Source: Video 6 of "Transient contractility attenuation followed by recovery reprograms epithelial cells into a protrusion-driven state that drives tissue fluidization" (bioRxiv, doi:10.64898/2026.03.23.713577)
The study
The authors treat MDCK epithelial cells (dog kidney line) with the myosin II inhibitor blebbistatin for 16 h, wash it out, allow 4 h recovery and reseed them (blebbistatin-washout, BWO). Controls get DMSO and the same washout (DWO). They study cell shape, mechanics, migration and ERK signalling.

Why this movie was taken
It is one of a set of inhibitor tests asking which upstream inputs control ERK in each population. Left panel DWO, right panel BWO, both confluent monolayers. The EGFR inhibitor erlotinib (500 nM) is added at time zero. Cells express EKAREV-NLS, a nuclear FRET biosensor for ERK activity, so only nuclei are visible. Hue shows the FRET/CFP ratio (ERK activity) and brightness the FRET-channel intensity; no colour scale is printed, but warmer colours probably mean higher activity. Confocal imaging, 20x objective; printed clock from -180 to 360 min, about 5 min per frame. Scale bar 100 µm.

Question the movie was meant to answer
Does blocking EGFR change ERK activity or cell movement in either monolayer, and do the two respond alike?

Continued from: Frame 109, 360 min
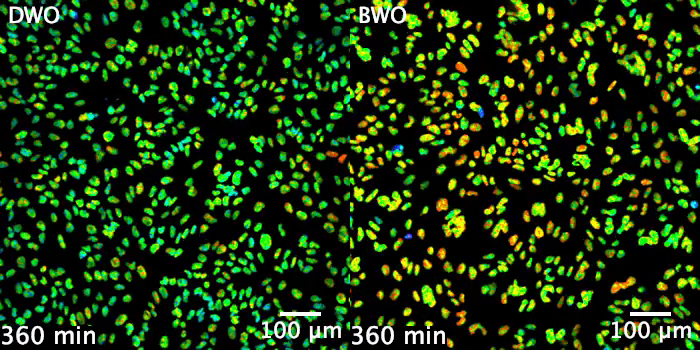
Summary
ERK activity in MDCK sheets reflects upstream drive through MEK opposed by feedback and phosphatases. From -180 to -5 min, both sheets produced asynchronous local ERK pulses, with BWO higher on average (taking warmer hues as a higher FRET ratio), and BWO cells moved about 1.7 times faster than DWO cells in aligned streams, including a swirl. At 0 min, BWO dropped to a lower ratio in one frame, stayed there, then recovered only part of the way by about 200 min. DWO ratios fell gradually from 5 min, were mostly low by 20 min and stayed low to 360 min, apart from small local rises such as those near 150, 240 and 355 min. DWO ERK therefore depends largely on EGFR activity. BWO kept switching ERK on and off, with a ring-like cluster rising by 180–185 min and a paired nucleus recovering from about 285 min. Many BWO nuclei were multilobed or clustered, probably after failed cytokinesis. One DWO cell with a multilobed nucleus entered mitosis at -85 min, re-formed several nuclei and probably died near 220 min. Other cells in both sheets probably died too.

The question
The movie answers the ERK part clearly, at the level of these two fields: the sheets do not respond alike. DWO loses most of its ERK activity, while BWO retains much of it (-15 min against 65, 230 and 360 min). The one-frame BWO step at 0 min is probably mainly a handling or optical effect. A companion movie of the HGF-receptor inhibitor glumetinib shows a similar step in DWO, whereas its BWO sheet loses ERK gradually over about 30 min. That makes the HGF receptor the leading candidate for sustaining BWO ERK, although equal EGFR block is not shown here.

Movement differs between the sheets more than it changes with the drug. Tracked BWO nuclei move at about 18 µm/h before erlotinib and 15–18 µm/h after it, still in streams. DWO slows from about 11 to 8 µm/h, a modest fall that may or may not be caused by the drug. In the glumetinib movie, BWO slows from about 24 to 13 µm/h, so a real loss of BWO movement can be seen this way. Without a vehicle-addition control or replicate fields, small effects on speed remain unresolved.

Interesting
1. Multilobed BWO nuclear clusters often change ERK together, while neighbours differ. They may be multinucleate cells left by failed cytokinesis. The DWO cell that divided abnormally shows that such cells are not unique to BWO, and that they can die hours later. Confidence is moderate for multinucleation, low for any effect on ERK. Membrane and DNA labels would test the first; comparing ERK and death in mono- and multinucleate cells of both sheets would test the second.

2. Probable deaths do not reliably activate neighbours. Some coincide with nearby ERK rises (-145 and -15 min), but others have no ring of activation, including the DWO cell that fragments at 220–245 min under erlotinib. In another epithelium, apoptosis triggers ERK waves (PMC11308913). The response may depend on how a cell dies or on EGFR. Confidence is low; a caspase reporter and laser-induced death with and without erlotinib would test this.

3. Erlotinib damps ERK fluctuations within DWO cells but hardly changes those in BWO cells, so pulsing may not require EGFR there. Confidence is moderate, because block may be incomplete. Phospho-EGFR measurement, higher doses, and erlotinib combined with inhibitors of the HGF receptor, other ErbB receptors, FAK or Src would separate the possibilities; a phosphorylation-dead sensor would check specificity.

